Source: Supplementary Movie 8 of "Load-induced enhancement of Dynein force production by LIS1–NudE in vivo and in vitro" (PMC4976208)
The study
The authors use an optical trap (a focused laser) to hold single lipid droplets in living COS1 cells, as a controlled obstacle to motion along microtubules. They ask how the motors carrying a droplet, kinesin-1 towards microtubule plus ends and dynein towards minus ends, perform under load.

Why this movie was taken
It is one of several example recordings from COS1 cells; no knockdown is stated for it. A single panel of label-free differential interference contrast (DIC) video; no fluorescent marker. Lipid droplets appear as round bodies with a bright and a dark side. The trap is unmoving and is placed over one moving droplet; the laser itself is not marked in the frames shown. Microtubules in these cells run radially, with plus ends mostly towards the periphery; the label 'Plus Ends' is printed at the top. Two time-of-day clocks are printed; the left one runs from 23:43:53.51 to 23:44:42.20, about 49 s over 360 frames. Scale bar 1 µm.

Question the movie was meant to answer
How does a motor-driven lipid droplet behave when an optical trap opposes its motion, and does that behaviour change with time or direction?

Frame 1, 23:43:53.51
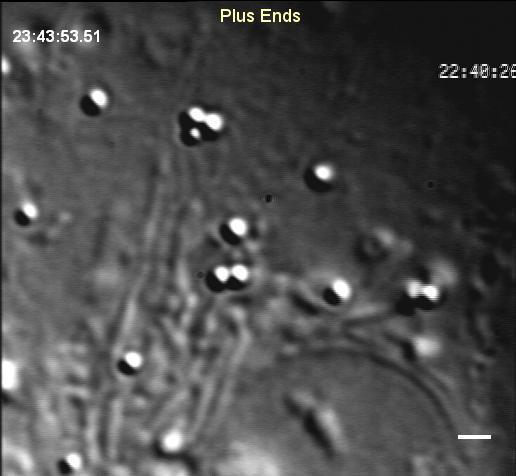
Lipid droplets, the cell's neutral-fat stores, are the cargo in this COS1 cell. Each has a core of triglyceride and sterol ester under a phospholipid monolayer, and its high refractive index makes it stand out in DIC and lets a laser grip it. From other work, kinesin-1 and dynein can share one droplet, pulling it outward or inward along microtubules, so it moves in runs, pauses and reversals. The trap acts like a spring: the farther the motors drag the droplet from its centre, the harder it pulls back, testing whether they stall, detach or hold on, and whether outward and inward teams differ.

The cell is spread thin, with droplets scattered from the nuclear region into smoother cytoplasm towards the plus ends. The curved envelope and dense body inside it, probably a nucleolus, mark the nucleus. Long threads run from beside it towards the periphery, matching the expected radial tracks; they are probably mitochondria or filament bundles aligned with microtubules rather than clearly single microtubules. One isolated droplet, a little under 1 µm across, lies among these threads, well placed for transport, while others sit in pairs or clusters. A single frame cannot show which droplets have engaged motors, or which one is trapped.

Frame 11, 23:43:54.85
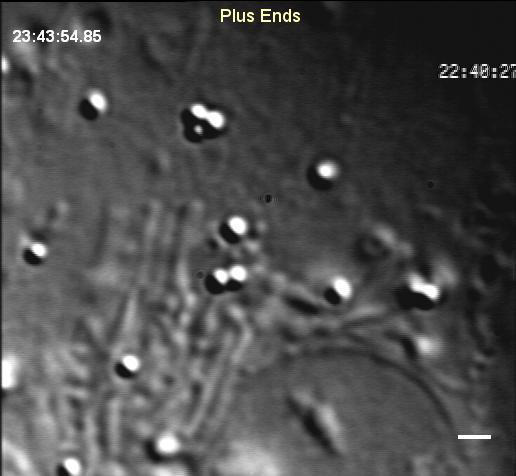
Motors are carrying one droplet inward. The droplet near the left edge of the field travels about 1.2 µm away from the plus ends in 1.3 s, so its mean speed is close to 0.9 µm/s. It first slips sideways as it heads inward, slows briefly, then keeps going along a slightly curved path. Diffusion of so large a body through cytoplasm would hardly give such a directed run. Dynein is therefore the likely driver, although the local microtubule's polarity is inferred. Nothing pulls the droplet back, and it has gone farther than a typical trap reaches, so it is probably free of the laser.

Most other droplets shift by only about 0.1 µm, consistent with pausing, tethering or passive jostling. A pair near the nucleus changes its overlap, as if its members shift against each other. The outer part of one long thread fades, perhaps by moving out of focus, but compression makes this uncertain. The trapped droplet still cannot be identified.

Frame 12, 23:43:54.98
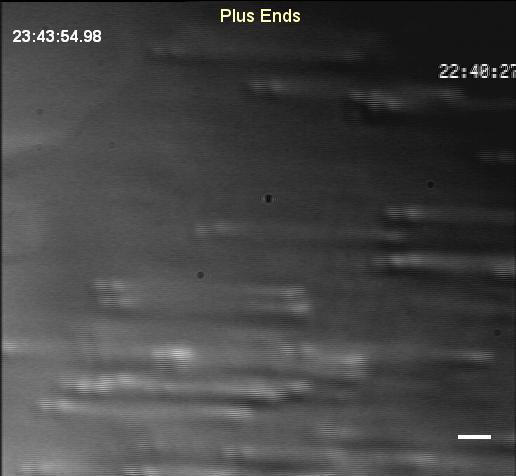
The motors cannot be read in this interval, because the whole cell is being carried sideways. Droplets and cytoplasmic texture all smear into parallel streaks, while small specks belonging to the camera or optics stay put. The streaks span roughly 6 µm, and the change from sharp to smeared takes only 0.13 s, implying tens of µm/s. That is far beyond the roughly 1 µm/s run seen earlier, and motors would not drive every droplet the same way at once. The operator is probably shifting the stage to bring a chosen droplet to the fixed trap.

For the droplets this should be mostly a ride with their surroundings: cytoplasm, microtubules and cargo move together, so the shift need not load the motors. The inward-moving droplet near the left edge could be the target, but the blur hides its identity and whether its run continues. No capture or stall is visible yet.

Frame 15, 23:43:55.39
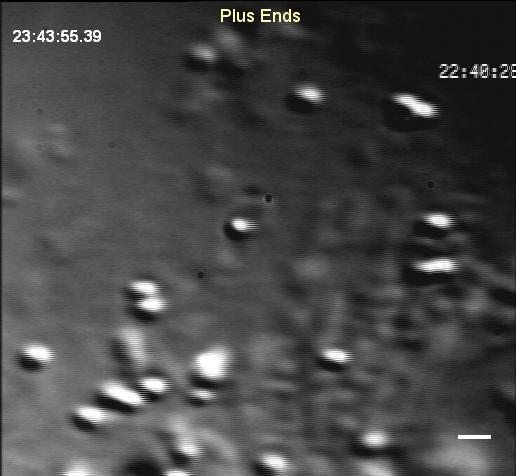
The laser has probably just caught its cargo. The stage shift ends within about 0.4 s: the view swings past its target and partly back, and settles with the cell carried about 6.3 µm sideways. Most droplets ride with their surroundings, keeping their arrangement to roughly 0.1 µm, as expected if cytoplasm, motors or tethers hold them over so short a time.

The isolated droplet, now in smooth cytoplasm near the middle of the field, is the exception. It lies close to where the shift would bring the earlier inward runner, with no rival nearby, so it is probably the same droplet. Relative to its neighbours, however, it has moved about 0.5 µm back outward, nearly all within the first 0.3 s of blur. That is close to 2 µm/s, faster than its own run and opposite to it, so the trap most likely drew it in against dynein's direction. Fluid drag during the jerk could have helped.

In related work with this assay, a motorised stage is used to place the trap over moving droplets (PMC6335402). Whether the motors stayed on their microtubule is not yet visible.

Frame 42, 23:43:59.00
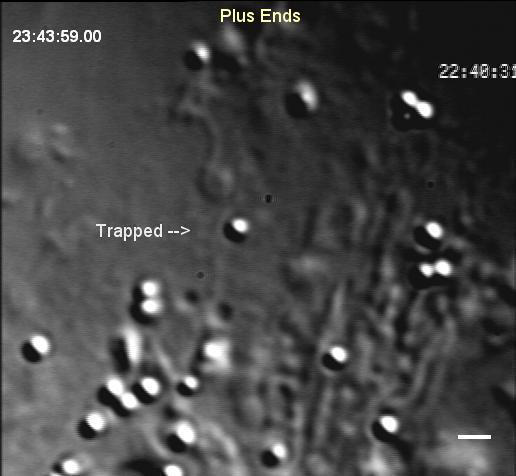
The laser now opposes this cargo: the printed label confirms the isolated droplet as the trapped one. It stays within about 0.03 µm of one position in the three seconds after the cell settles. Its motors may be disengaged, or they may be pulling without winning. In other work, a few piconewtons from a motor team stretch a typical trap by only tens to about a hundred nanometres; a pull at the upper end should show here, so any stalled pull must be weak or very brief.

Some untrapped droplets still move, so transport continues in the cell. A droplet closer to the nucleus advances about 0.5 µm outward, mostly within one second, consistent with kinesin-1, although it also comes into focus. A smaller droplet slides about 0.6 µm sideways, away from a bright body. The touching pair slowly swivels but stays together, perhaps through uneven pulling or tethering. Many other free droplets barely move, so stillness alone does not show that the trap has stalled motors.

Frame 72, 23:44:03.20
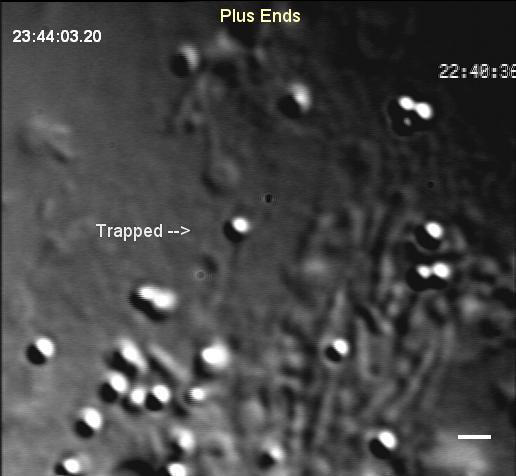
The trap still has control of its cargo: about eight seconds after the cell settled, the trapped droplet shows no resolvable excursion either way. Its motors may be disengaged or pulling below visible range, so there is still no sign of stalling, detachment or a direction-dependent response.

Transport continues around it, in both directions. A free droplet near the nucleus shifts about 0.5 µm inward, mostly in the first 1.3 s, while another not far away creeps about 0.25 µm outward, so drift of the whole cell cannot explain both. A faint, unidentified organelle travels roughly 1.2 µm outward in about 2 s, probably driven by kinesin.

The droplet pair swings rapidly, then rocks back and forth without leaving, which suggests loose tethering with thermal or uneven motor forces. In the cluster, a small droplet parts from one neighbour and settles against another late in the interval. The two had therefore not fused, though what moved them apart is unclear.

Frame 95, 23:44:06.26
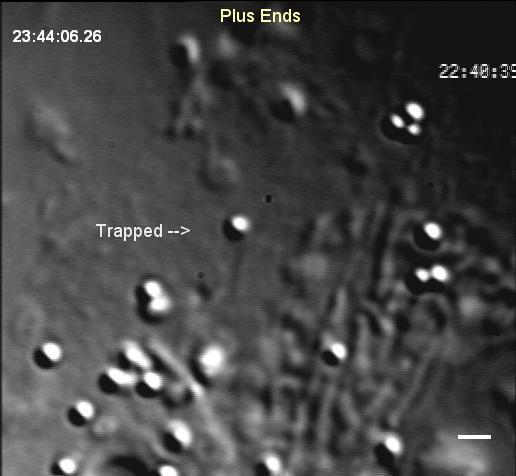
The trapped droplet still stays at its trap position about 11 s after the cell settled, yet a usable track apparently runs beside it. A small organelle emerges against the droplet's side and runs about 3 µm inward in roughly 1.6 s, near 2 µm/s, until it meets a bright body. This is about twice the speed of the earlier droplet run, and dynein is the likely driver. Its shading is the reverse of a lipid droplet's, so it is probably a watery vesicle rather than fat. A second such organelle, the one that had moved outward before, drifts on and then reverses, going more than 1 µm inward in the last 1.5 s. Transport therefore works around this spot, so the droplet's stillness probably reflects its own motors (disengaged, or outpulled by the trap) rather than a lack of microtubules.

Free droplet groups turn without dispersing. A third, small droplet comes into clear view as the group near the outer edge turns by about 50° in the first 1.5 s; the pair inward of the trap swings nearer upright, mostly in the last half-second. Off-centre pulling or thermal motion could cause this. Near the nucleus, a thread, perhaps a mitochondrion, lengthens inward as a small droplet beside it vanishes; focus change could explain both.

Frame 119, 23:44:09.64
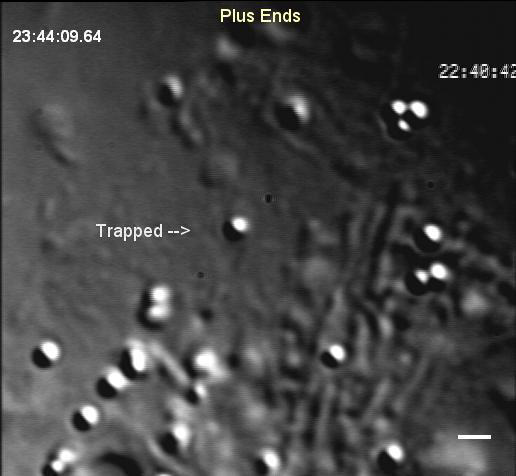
Motors keep working around the trapped droplet while it makes no visible excursion, now about 14 s after the cell settled. Its motors remain unread: any pull is too weak or too brief to show.

A dark organelle inward of the trap runs about 1 µm farther inward in 1.1 s. It is the second, slower one of the last interval; the fast one was lost at the bright body. It then stops and works back outward by about 0.5 µm. It has now travelled in both directions without any laser load, so runs can end and reverse on their own, perhaps through detachment, a barrier or a switch between dynein and kinesin.

Near the nucleus, a clustered droplet moves about 0.8 µm outward, mostly within 0.6 s, until it overlaps its neighbour. Kinesin-1 is plausible, but overlap does not prove fusion. Toward the periphery, a droplet moves about 1.2 µm inward and sideways, faster late on. Nearby strands shift too, so local cytoplasmic movement may contribute.

The small droplet beside the nuclear thread reappears as the thread shortens again, favouring focus change over growth.

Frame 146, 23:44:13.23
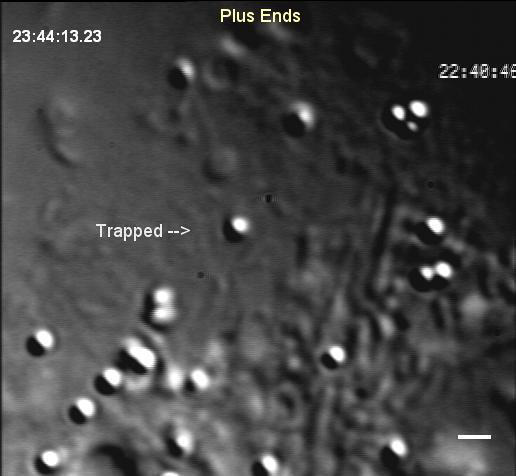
The trap continues to hold its cargo without a visible excursion, now about 18 s after the cell settled, so neither stalling nor escape can be read here.

The dark organelle that had paused inward of the trap apparently resumes, moving about 0.5 µm inward within 0.7 s before it is lost from view. The pause was therefore probably temporary, with motors re-engaging or a barrier clearing. Near the outer edge, one free droplet creeps about 0.6 µm, mainly outward, while its neighbour shifts about 0.25 µm inward. Kinesin-1 could drive the first, but its slow pace also fits drag by surrounding cytoplasm.

Nearer the nucleus, a bright body appears to travel about 1 µm sideways and slightly inward, overlapping a small droplet and then separating, though their overlap leaves identities uncertain. The nearby thread bends, as a flexible mitochondrion might, while focus still confuses its length. The droplet pair keeps rocking to and fro, supporting loose tethering.

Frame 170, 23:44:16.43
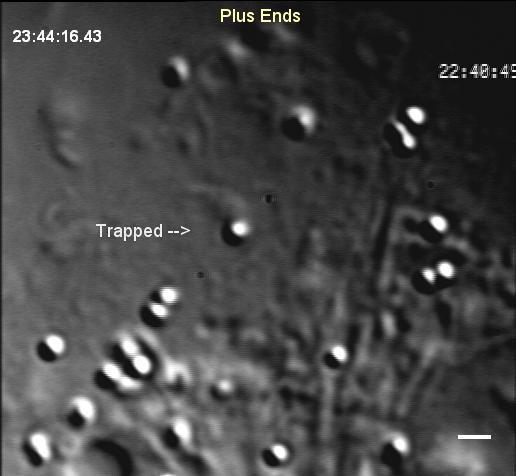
The trapped droplet makes its first clear tug, about 21 s after the cell settled: in the last quarter-second it shifts about 0.12 µm inward while its nearest pair holds still. That is small, but several times its usual jitter of about 0.02 µm, so it is a real displacement; dynein pulling against the trap is a good candidate. A pale, rounded organelle complicates this. It travels about 1 µm inward in the first 1.1 to 1.6 s, then slows just outward of the droplet. Dynein probably drove it, again suggesting a usable track here. The organelle could have been obstructed by the droplet, or nudged it, but contact is unproven.

Near the nucleus, a small droplet leaves the bright body it had met and moves about 0.75 µm sideways, mostly between 14.3 and 15.9 s on the clock, then stops and blurs; the two had not fused. Several other droplets there creep 0.3–0.5 µm outward, too slowly to separate kinesin-1 from local cytoplasmic movement. The outer trio turns by roughly 30°, while the cluster's overlapped bodies resolve into separate droplets.

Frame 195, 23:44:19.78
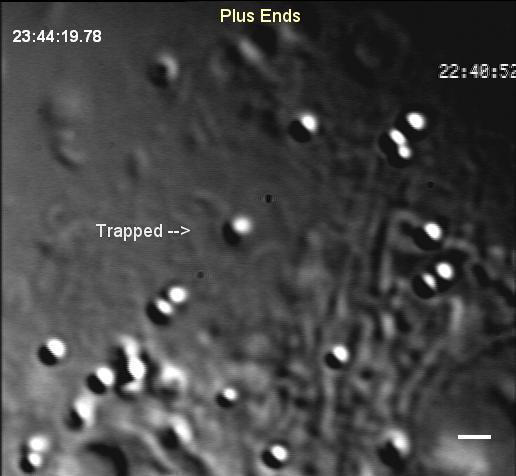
The trapped droplet falls back outward by about 0.1 µm within 0.3 s, undoing the inward tug in my last note, then stays put for more than 3 s. This quick return is what a failed escape attempt should look like: in related droplet-trapping work, droplets that detach fall back rapidly to the trap centre (PMC6335402). A passing nudge is still possible, but the pale organelle just outward of the droplet lingers for about a second after the return and only then fades, so it did not simply push past. One small excursion cannot reveal a direction-dependent response.

In the cluster near the nucleus, one droplet moves about 0.3 µm away from its smaller neighbour, so a clear gap opens; they were touching, not fused. A body nearer the nucleus resolves into two droplets after about 2 s, more likely unmasking a hidden neighbour than division. The small droplet that had stopped and blurred sharpens again, so it had probably shifted in depth. Toward the plus ends, one droplet slips about 0.3 µm sideways in the last second while defocusing, which need not involve motors. The pair inward of the trap keeps rocking, still joined.

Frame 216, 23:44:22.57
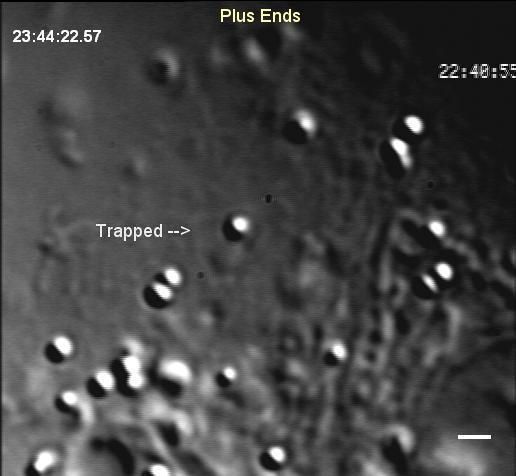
Several free cargoes move outward while the trapped droplet, now about 27 s after the cell settled, makes no resolvable excursion, so the trap still hides whatever its motors do.

The pair inward of the trap finally leaves its spot. It advances about 0.5 µm outward, still joined, mostly in one step after the first half-second and another in the last 0.4 s. A small droplet nearer the nucleus covers a similar distance, mostly in the first second. Kinesin-1 could drive both, in short or weakly engaged pulls, and their different timing and nearby stationary droplets argue against whole-cell drift. Local cytoskeletal movement remains possible at this pace. If a tether held the pair, it was not a fixed one.

Farther inward, an elongated bright body resolves into a small droplet, moving about 0.6 µm outward, and a curved thread, so the two had been overlapping. A larger ring-like body becomes solid and droplet-like, probably by shifting in depth.

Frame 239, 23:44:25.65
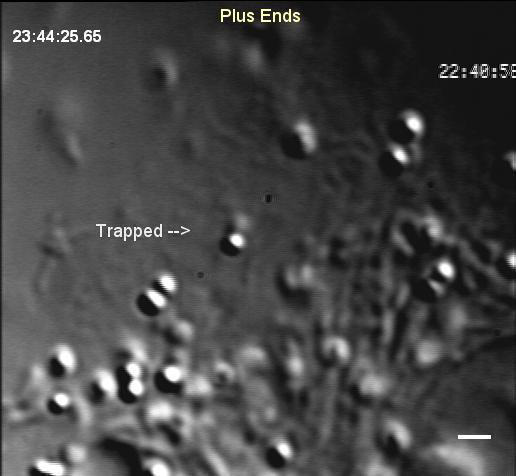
The trapped droplet now makes its first large excursion, moving about 0.5 µm inward, and dynein pulling against the trap is the leading explanation. It holds still for about 1.5 s, covers 0.2 µm between about 24.1 and 24.6 on the clock, gains most of the rest by 25.2, then stalls near 0.5 µm without snapping back. This is about four times the earlier tug, much longer-lasting, and in the same direction. It also lies well beyond 0.2 µm, the range within which related work counts escape attempts (PMC6335402), so the droplet may be nearing the limit of the laser's hold; escape is not yet shown.

The pale body that appears just outward as the droplet moves off is a caution. It stays close to the trap position while the gap to the droplet widens, so steady pushing explains the half-micrometre move poorly; it may instead be a second object entering the trap and weakening its grip. Other droplets shift inward by 0.2–0.4 µm, but the clearest of these move mainly earlier, so regional drift explains the late pull poorly.

Meanwhile, another pale body travels roughly 0.7 µm outward from the cluster toward the rocking pair, plausibly with kinesin. Many nearby droplets blur as focus changes.

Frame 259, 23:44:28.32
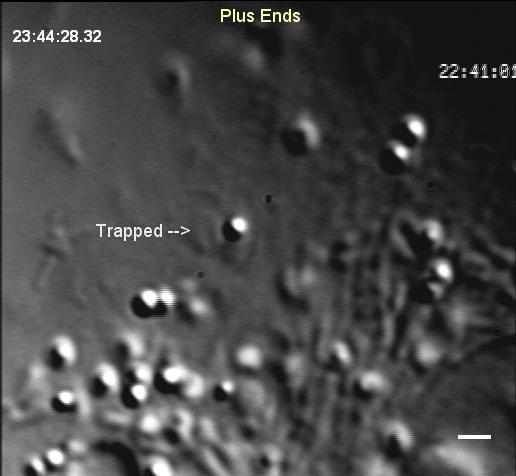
The trapped droplet recovers the 0.5 µm it lost, returning outward to its earlier position by about 27.1 on the clock, so the laser had not lost it. The return is stepped: about 0.35 µm in the first half-second (roughly 0.7 µm/s), a short pause, then the last 0.14 µm more slowly. A motor-free droplet would probably snap back faster, as it did after its small tug. This return could therefore mean that dynein slipped or let go in steps, that kinesin-1 helped, or that viscous cytoplasm slowed recoil. The pale body at the trap position merges with the droplet's outward edge as the droplet returns and leaves a faint fringe there, so both may now sit in the trap. One large inward pull and return is not yet evidence of a direction-dependent response.

The other pale body heading for the droplet pair moves another 0.8 µm outward in about 0.9 s, plausibly with kinesin, then halts beside the pair and looks like two bodies. The pair swings upright, then reverses to lie side by side without parting, perhaps tugged or bumped, though it had rocked before. In the cluster, a small droplet sharpens as it shifts about 0.4 µm inward, partly a depth change.

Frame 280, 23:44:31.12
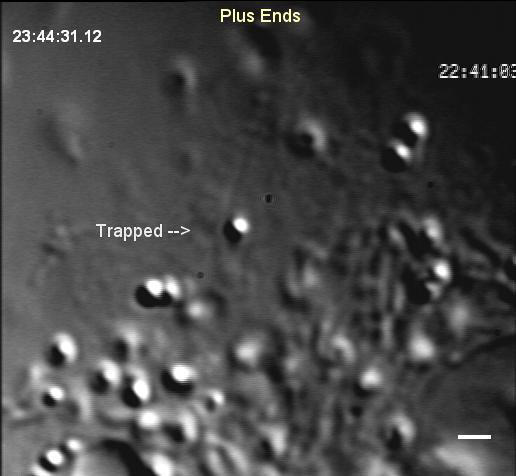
The trapped droplet sits still again. For nearly 3 s after its return, now about 36 s after the cell settled, it shows no resolvable excursion either way, so the inward pull was neither repeated at once nor answered by an outward one. If dynein caused it, that team has let go or is now outpulled by the trap. A single unrepeated displacement also still fits a passing body.

The untrapped pair keeps pivoting: its smaller member swings below its partner, then above it between 29.7 and 30.2 on the clock. The pair then advances about 0.2 µm outward in the last 0.4 s, while the pale body beside it stays put. The body therefore no longer seems to be pushing it; a brief kinesin-1 tug is plausible.

In the cluster, one droplet shifts about 0.25 µm sideways in the first half-second, and its pale neighbour then fades from view. Hiding or a depth change is as likely as fusion. A small droplet nearby moves about 0.4 µm, becomes ring-like, then sharpens, so it too changed depth.

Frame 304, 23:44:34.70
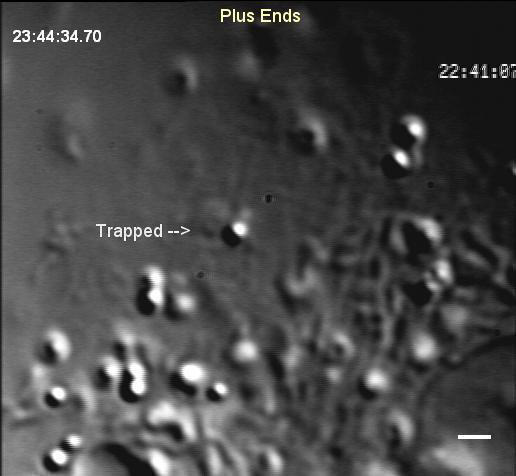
The trapped droplet starts inward again, by about 0.13 µm in the last 0.3 s, after more than 3 s of near stillness broken only by a single-frame inward tick of about 0.08 µm near 32.5 on the clock. A faint pale body emerges just outward of it beforehand and is still there during the shift. A pale body has now accompanied the large excursion, this shift and probably the earlier small one, so a second object sharing the trap is a real possibility. It hardly moves as the droplet sets off, however, and it stayed near the trap during the half-micrometre pull, so it looks more like a competitor for the laser than a pusher. Dynein remains the likelier source of force.

The untrapped pair stays joined while its smaller member swings outward from beside its partner, quickly in the first half-second and then gradually until nearly upright. The neighbouring pale body slides about 0.3 µm sideways, mostly after 33 s, so it did not start the turn. Off-centre motor pulling or thermal motion could explain the swing.

In the cluster, a bright body reappears against the droplet where its neighbour had faded. If it is the same body, it had been hidden or out of focus, and the two had not fused.

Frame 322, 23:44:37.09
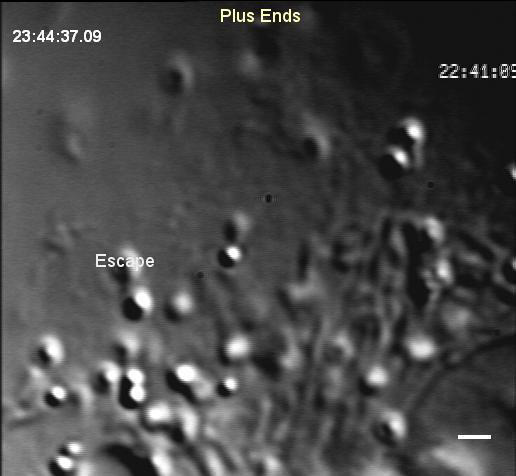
Dynein appears to pull the trapped droplet out of the laser's hold. The small inward shift in my last note was the start of a run that adds almost 0.9 µm in 1.3 s, with a fastest stretch near 1 µm/s, and takes the droplet about 1.0 µm from where it was held. It then slips back by about 0.2 µm within 0.3 s and holds, creeping slightly inward. The authors' label changes to "Escape" at this slip, about 41 s after the cell settled. A partial slip that stops so far out suggests that some motors let go while others, or the cytoplasm, still hold the droplet, and that the trap's pull has become weak.

The pale body grows more distinct and droplet-like and moves only about 0.2 µm inward, into the vacated trap position, while the gap to the droplet opens to almost a micrometre. It cannot have pushed the droplet all that way, though competition for the trap may have eased the escape.

The rocking pair finally parts: its outer member moves outward and sideways in two quick steps after about 35.6 on the clock. They had not fused; unequal motor pulls or a broken attachment could separate them.

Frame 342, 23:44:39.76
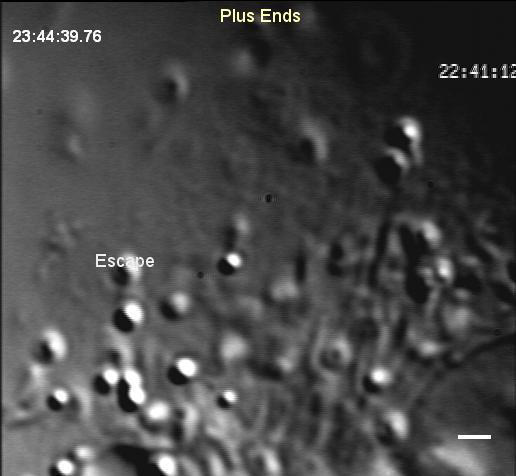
The escape now looks secure: the released droplet does not spring back but creeps a further 0.2 µm inward at a nearly steady pace of about 0.08 µm/s, ending roughly 1.1 µm from where the trap held it, with a small sideways wobble. This is about a tenth of its escape speed. A pale droplet-like body stays at the vacated trap position while the gap between them widens, so it is not pushing this later movement. Dynein may be weakly engaged or hindered by cytoplasm. Slow local drift could also carry the droplet at this pace, but other free droplets move in different directions, some inward and some outward, so there is no single flow.

In the former rocking pair, the inner member moves about 0.4 µm inward and 0.3 µm sideways while its partner stays nearly still, confirming that they have separated; a dynein pull is plausible. In the cluster, one droplet becomes sharper and rounder as its pale neighbour fades, probably by a depth change; fusion is not shown.

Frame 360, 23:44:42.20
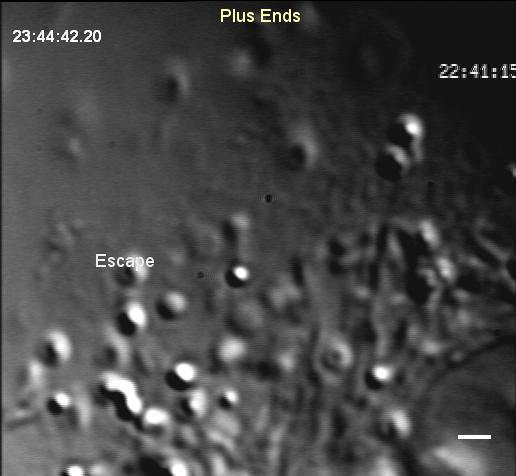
The released droplet picks up pace and runs farther inward: about 0.35 µm in the first 1.1 s, then a little more before it stops about 1.5 µm inward of its trapped position, sliding about 0.2 µm sideways as it slows. The pale body at the old trap position and another pale droplet nearby shift by only about 0.1 µm, so local drift does not explain this step; dynein is still, or again, engaged. Its progress since leaving the trap has been a fast run, a slip, a slow creep and a second short run, so motors probably engage intermittently, or cytoplasm obstructs them. The droplet is clearly outside the laser's effective hold. This one recording shows excursions and an escape inward and none outward, too little to establish a direction-dependent response.

Both members of the former rocking pair now stay within about 0.15 µm of their places, well apart. In the cluster, a small droplet comes against its neighbours between 41.4 and 41.8 on the clock, forming a chain; contact does not show fusion. Another droplet sharpens nearby, probably by changing depth.

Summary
Kinesin-1 and dynein can share a lipid droplet, carrying it outward or inward along microtubules, while the trap pulls it back like a spring. At 23:43:53.5–54.9 a free droplet near the left edge ran about 1.2 µm inward at roughly 0.9 µm/s, probably with dynein. The field then shifted by about 6.3 µm, and this droplet, by landmark matching, was probably the one caught. Within about 0.3 s it moved some 0.5 µm back outward relative to its neighbours, most likely drawn in by the laser.

The trapped droplet then stayed within about 0.05 µm for 20 s while other cargoes moved both ways around it. At 23:44:16.4 it made a 0.12 µm inward tug and fell back within 0.3 s. From 24.1 it moved 0.5 µm inward, stalled and returned in steps by about 27.1. From 34.5 it ran about 1.0 µm inward by 36.0, slipped back 0.2 µm, crept on, ran again from about 39.8, and rested near 1.5 µm from the trap.

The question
The movie answers partly. The droplet is mostly held, pulls inward with a small and then a much larger, longer excursion, and escapes inward after about 40 s. Dynein is the likely driver. In related work, the force and persistence of dynein-driven droplets in COS-1 cells increase over successive attempts under load (PMC6335402). This sequence fits that, but two clear failed excursions before one escape cannot establish it. For comparison, in one LIS1 knock-down recording from the same paper the trapped droplet makes only excursions below about 0.2 µm and does not escape.

Direction dependence is not answered, because no outward run under load occurs. Brief stalls and detachments can be missed at this frame rate, and the movie gives no force or trap stiffness.

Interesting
1. A pale body lies at or just outward of the trap position during the large excursion and escape, and remains there at 42.20. It barely moves while the droplet travels 0.5 µm and later 1 µm away, so it did not push it that far; it may be a second trapped object that lowered the laser's hold. Double trapping is described as common in this assay (PMC6335402). I am fairly sure of the association, not the effect. Lipid and organelle dyes, with trap-force recording, would test it.

2. Droplets touch, swivel for many seconds and separate without fusing; the pair inward of the trap parts from about 35.6. Weak tethers or shared tracks could hold them. I am confident that this pair did not fuse, but unsure about tethers. Labelling droplet proteins and microtubules, then depolymerising microtubules, would separate these ideas.

3. All clear excursions of the trapped droplet after capture are inward, matching its probable run before it, whereas an untrapped dark organelle nearby reverses several times. The droplet's motors may keep a directional bias through a long hold. I am unsure, given one droplet. Trapping many inward- and outward-moving droplets, with and without dynein inhibition, would test it.

